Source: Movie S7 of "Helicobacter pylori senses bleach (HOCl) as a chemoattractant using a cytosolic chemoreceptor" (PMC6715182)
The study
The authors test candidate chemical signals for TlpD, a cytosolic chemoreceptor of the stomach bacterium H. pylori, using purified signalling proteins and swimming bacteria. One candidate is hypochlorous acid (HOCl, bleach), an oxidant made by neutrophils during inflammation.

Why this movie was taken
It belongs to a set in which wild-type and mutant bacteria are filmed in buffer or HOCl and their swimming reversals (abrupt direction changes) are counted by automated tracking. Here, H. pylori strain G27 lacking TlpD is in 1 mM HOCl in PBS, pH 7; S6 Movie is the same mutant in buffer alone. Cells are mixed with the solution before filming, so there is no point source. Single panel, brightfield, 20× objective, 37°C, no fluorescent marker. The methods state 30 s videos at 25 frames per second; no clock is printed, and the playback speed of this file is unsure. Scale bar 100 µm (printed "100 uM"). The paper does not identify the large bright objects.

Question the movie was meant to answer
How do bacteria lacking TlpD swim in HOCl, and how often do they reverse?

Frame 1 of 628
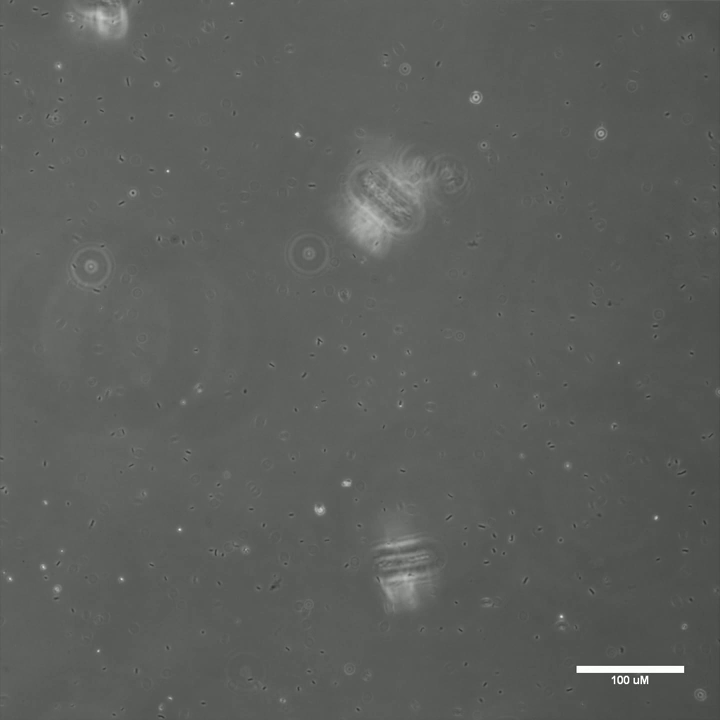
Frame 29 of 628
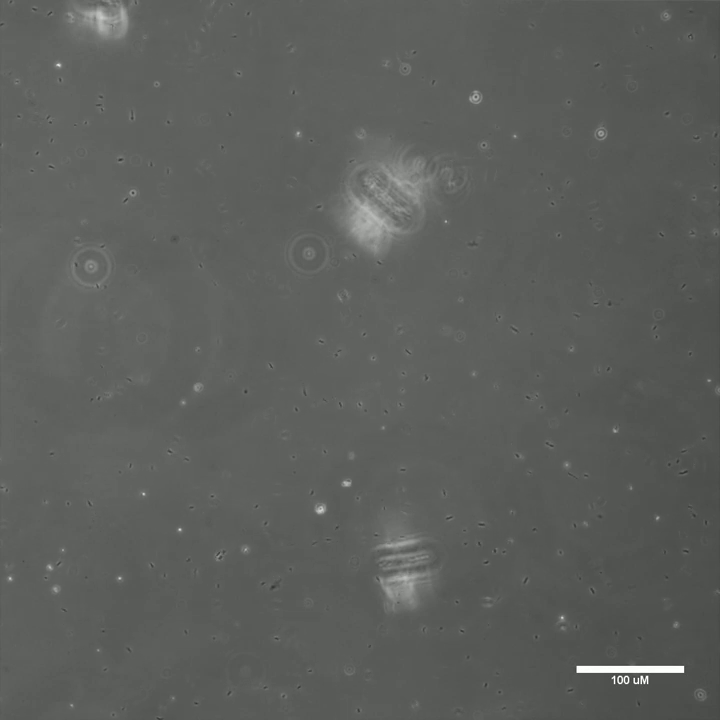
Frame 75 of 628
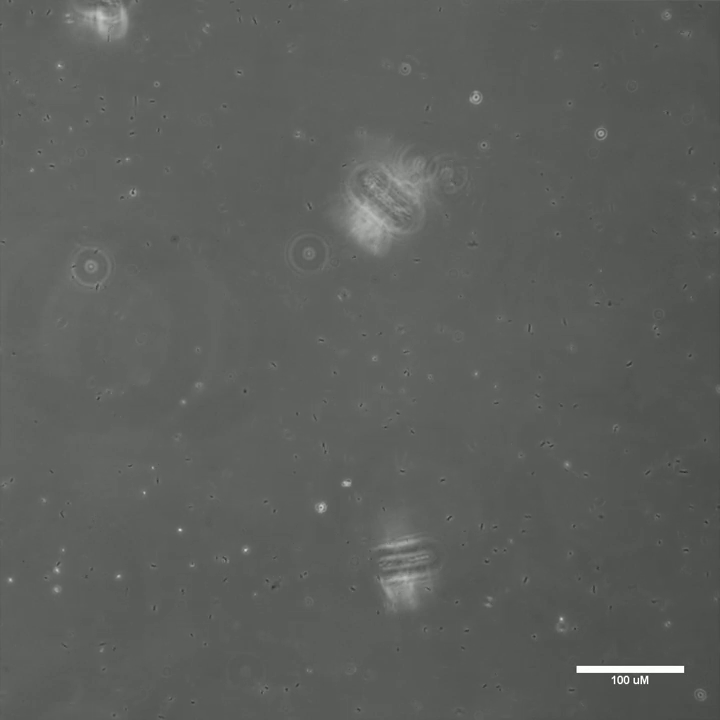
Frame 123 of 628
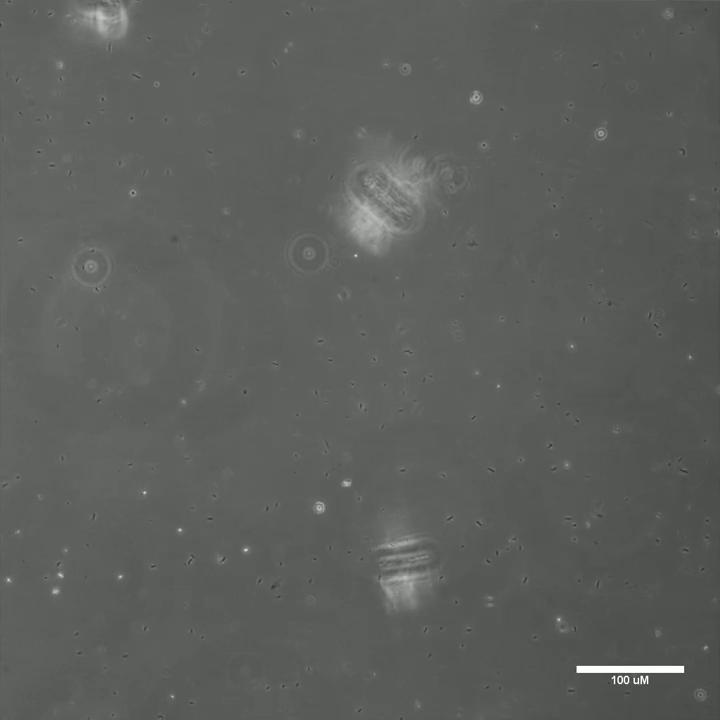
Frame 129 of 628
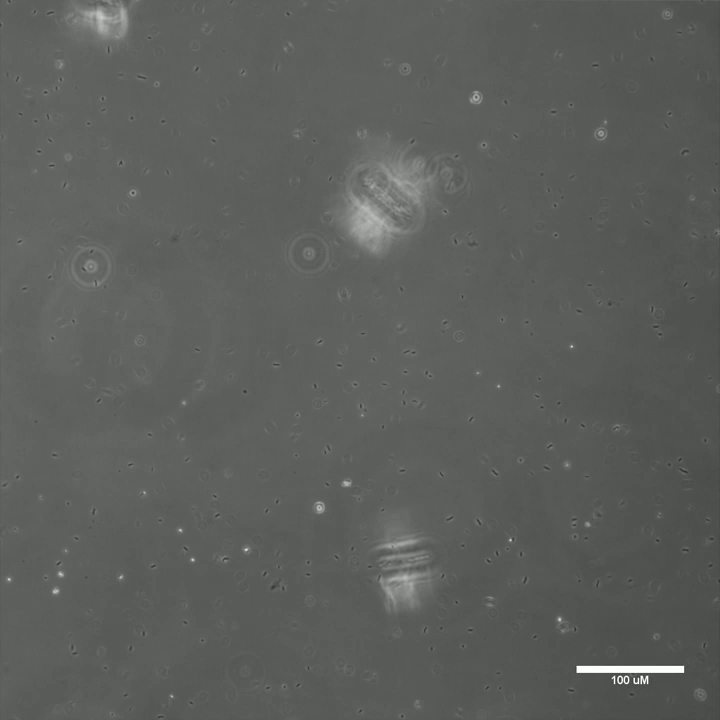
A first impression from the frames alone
ΔTlpD cells circle mostly in one sense, which may report a locked flagellar rotation mode. In the tracked counts, 58 of 68 completed circles in HOCl and 21 of 21 in buffer turned the same way, while wild type curved both ways about equally. In other work the sense of near-surface circles reports the direction of flagellar rotation (PMC7834020). The inference is that loss of TlpD holds the motors near one rotation state, as low CheA activity would. Circle sense could then be a readout of signalling that does not need reversals.

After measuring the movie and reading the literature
Stomach bacteria lacking TlpD circle one way
In two movies, stomach bacteria missing the TlpD sensor that were in focus circled almost all one way (51 of 54 and 14 of 14 cells), while seven out-of-focus cells all circled the other way, which fits one flagellar rotation direction beside two glass surfaces but does not prove it.

Two things first. The movies cannot show flagella, which glass is in focus, or true handedness, so the mechanism is untested. And the strain that should behave most like a 'locked' cell, cheA, did not clearly do so: its in-focus cells turning more than 90° were mixed, 4 clockwise and 6 anticlockwise, and its four full circles came from one cell.

What is seen is solid. Helicobacter close to glass swims in circles. Among in-focus cells lacking TlpD that completed a circle, about 51 of 54 in HOCl and 14 of 14 in buffer turned anticlockwise on screen. This survives merging of broken tracks, changed settings and a count of cells present at one time.

The buffer movie adds something the first reader missed. Seven further circling cells turned clockwise, and all seven were blurred. They include dim cell-like blurs as well as very bright ones, so clumps are not the whole story. A swimmer with one rotation direction should circle oppositely beside opposite surfaces, so two senses at two depths fit one rotation state. The separation is not perfect at every setting: a stray blurred anticlockwise cell appears in some, and short arcs are less pure, especially in HOCl. A test within single tracks that changed focus was uninformative.

The paper gives a likely reason. The tlpD mutant reverses 0.53 to 0.62 times per second against 1.77 in wild type and 0.32 in cheA (Fig 5E). Few reversals should leave one rotation direction dominant. Published work shows one-sense circling for cells lacking CheY and after urea. But cheA reverses least and is mixed here. It had few surface circlers, so this may be focus or sampling; equally, the tlpD pattern may depend on something other than low signalling. I therefore hold one predominant state in these two movies at 0.7, and TlpD loss as its cause at 0.45.

The contrast with wild type is moderate. In-focus arcs over 90° were 8 clockwise and 9 anticlockwise in buffer and 4 and 4 in HOCl, unlike tlpD (p from 0.003 to 0.0001), but for full circles there are too few wild-type cells to test. A few in-focus tlpD cells circle clockwise or change curvature at a reversal, so 'locked' is too strong.

The paper reports the low reversal rate, not circle sense. The readout itself is already in print (PMC7834020). What remains new is its appearance in a receptor mutant, awaiting one-surface filming with cheA, cheY and complemented controls.

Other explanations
1. Focal plane and surface access: the ΔtlpD movies happen to hold many cells at one glass surface, the others do not. For: controls have almost no in-focus full circles; sense depends on focus. Against: in-focus WT cells over 90° are 8 CW/9 CCW and 4/4, unlike ΔtlpD, though a 90° arc may not be surface circling. 0.2 as the main cause of the strain difference. 
2. Any smooth swimmer does this; nothing special to TlpD. For: ΔcheY is published. Against: ΔcheA in-focus cells over 90° are mixed, 4/6, though few are clear circlers. Not decided; 0.5. 
3. Held in the reverse (puller) state. Same on-screen pattern possible, since handedness is unknown. Against: published default is CCW rotation. My speed test could not decide. 0.1. 
4. Cell shape or another field-specific property sets the sense. For: one field per condition, no complementation, ΔcheA does not match. Against: two separate ΔtlpD movies agree in focus. 0.15. 
5. Bright circlers are clumps, not cells at the other surface. For: 8 of 18 tracks have very bright cores; within-track depth test uninformative. Against: 8 of 18 have dim cores and also all turn CW. 0.15; the in-focus bias would stand. 
6. Recounting or tracker error. Against: merged counts, simultaneous counts and altered settings, paths on frames. 0.02. 
7. HOCl causes it. Against: present in buffer, 14 of 14 in-focus cells. 0.03.

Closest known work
Nearest: PMC7834020 (opened). Same: H. pylori circle sense near glass reports rotation; ΔcheY (>150 cells) circles one way; urea pushes WT to one sense; bias is argued to say more than reversal rate. Differs: no receptor mutant or HOCl in the passages I read. What is left as new: one-sense circling in a ΔtlpD strain, and sense swapping with focal class. 
PMC11237671 (passages): infers CCW bias from low reversal in ΔcheA, ΔcheW, ΔcheY and ΔtlpA; no circle sense or ΔtlpD test in the passages seen. 
PMC6715182 (source, opened): low ΔtlpD reversal. 
PMC11634455 (opened): review; no mutant circle sense in passages returned. 
PMC13001251 (opened): no match for reversal, circling or rotation words. 
PMC4959281 (Collins 2016): not available. 
PMC4438609 (abstract): surface properties can change E. coli circle orientation.

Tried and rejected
Speed across reversals (pusher v puller): 13 in-focus and 21 out-of-focus sense flips, no consistent faster sense (p = 0.50, 0.63). It did not recover the published 1.6-fold asymmetry, so the null does not count. Within-track focus change v curvature sign: mixed signs, short bright stretches, implausible curvatures, probable link errors; it neither supports nor refutes two surfaces. ΔcheA as agreement: my first draft cited 4 of 4 full circles; these are one cell, short in-focus runs are 17 CW/29 CCW, and other settings give 1 CW/3 CCW. Withdrawn as support. WT 'both ways equally': only 3 full circles in buffer and 1 in HOCl; kept only for arcs over 90°. CW in-focus S7 tracks: #529 is a real cell making about 2.3 turns; #1533 is a tight circle near a bright particle, and #1554 lies close by. Unresolved.

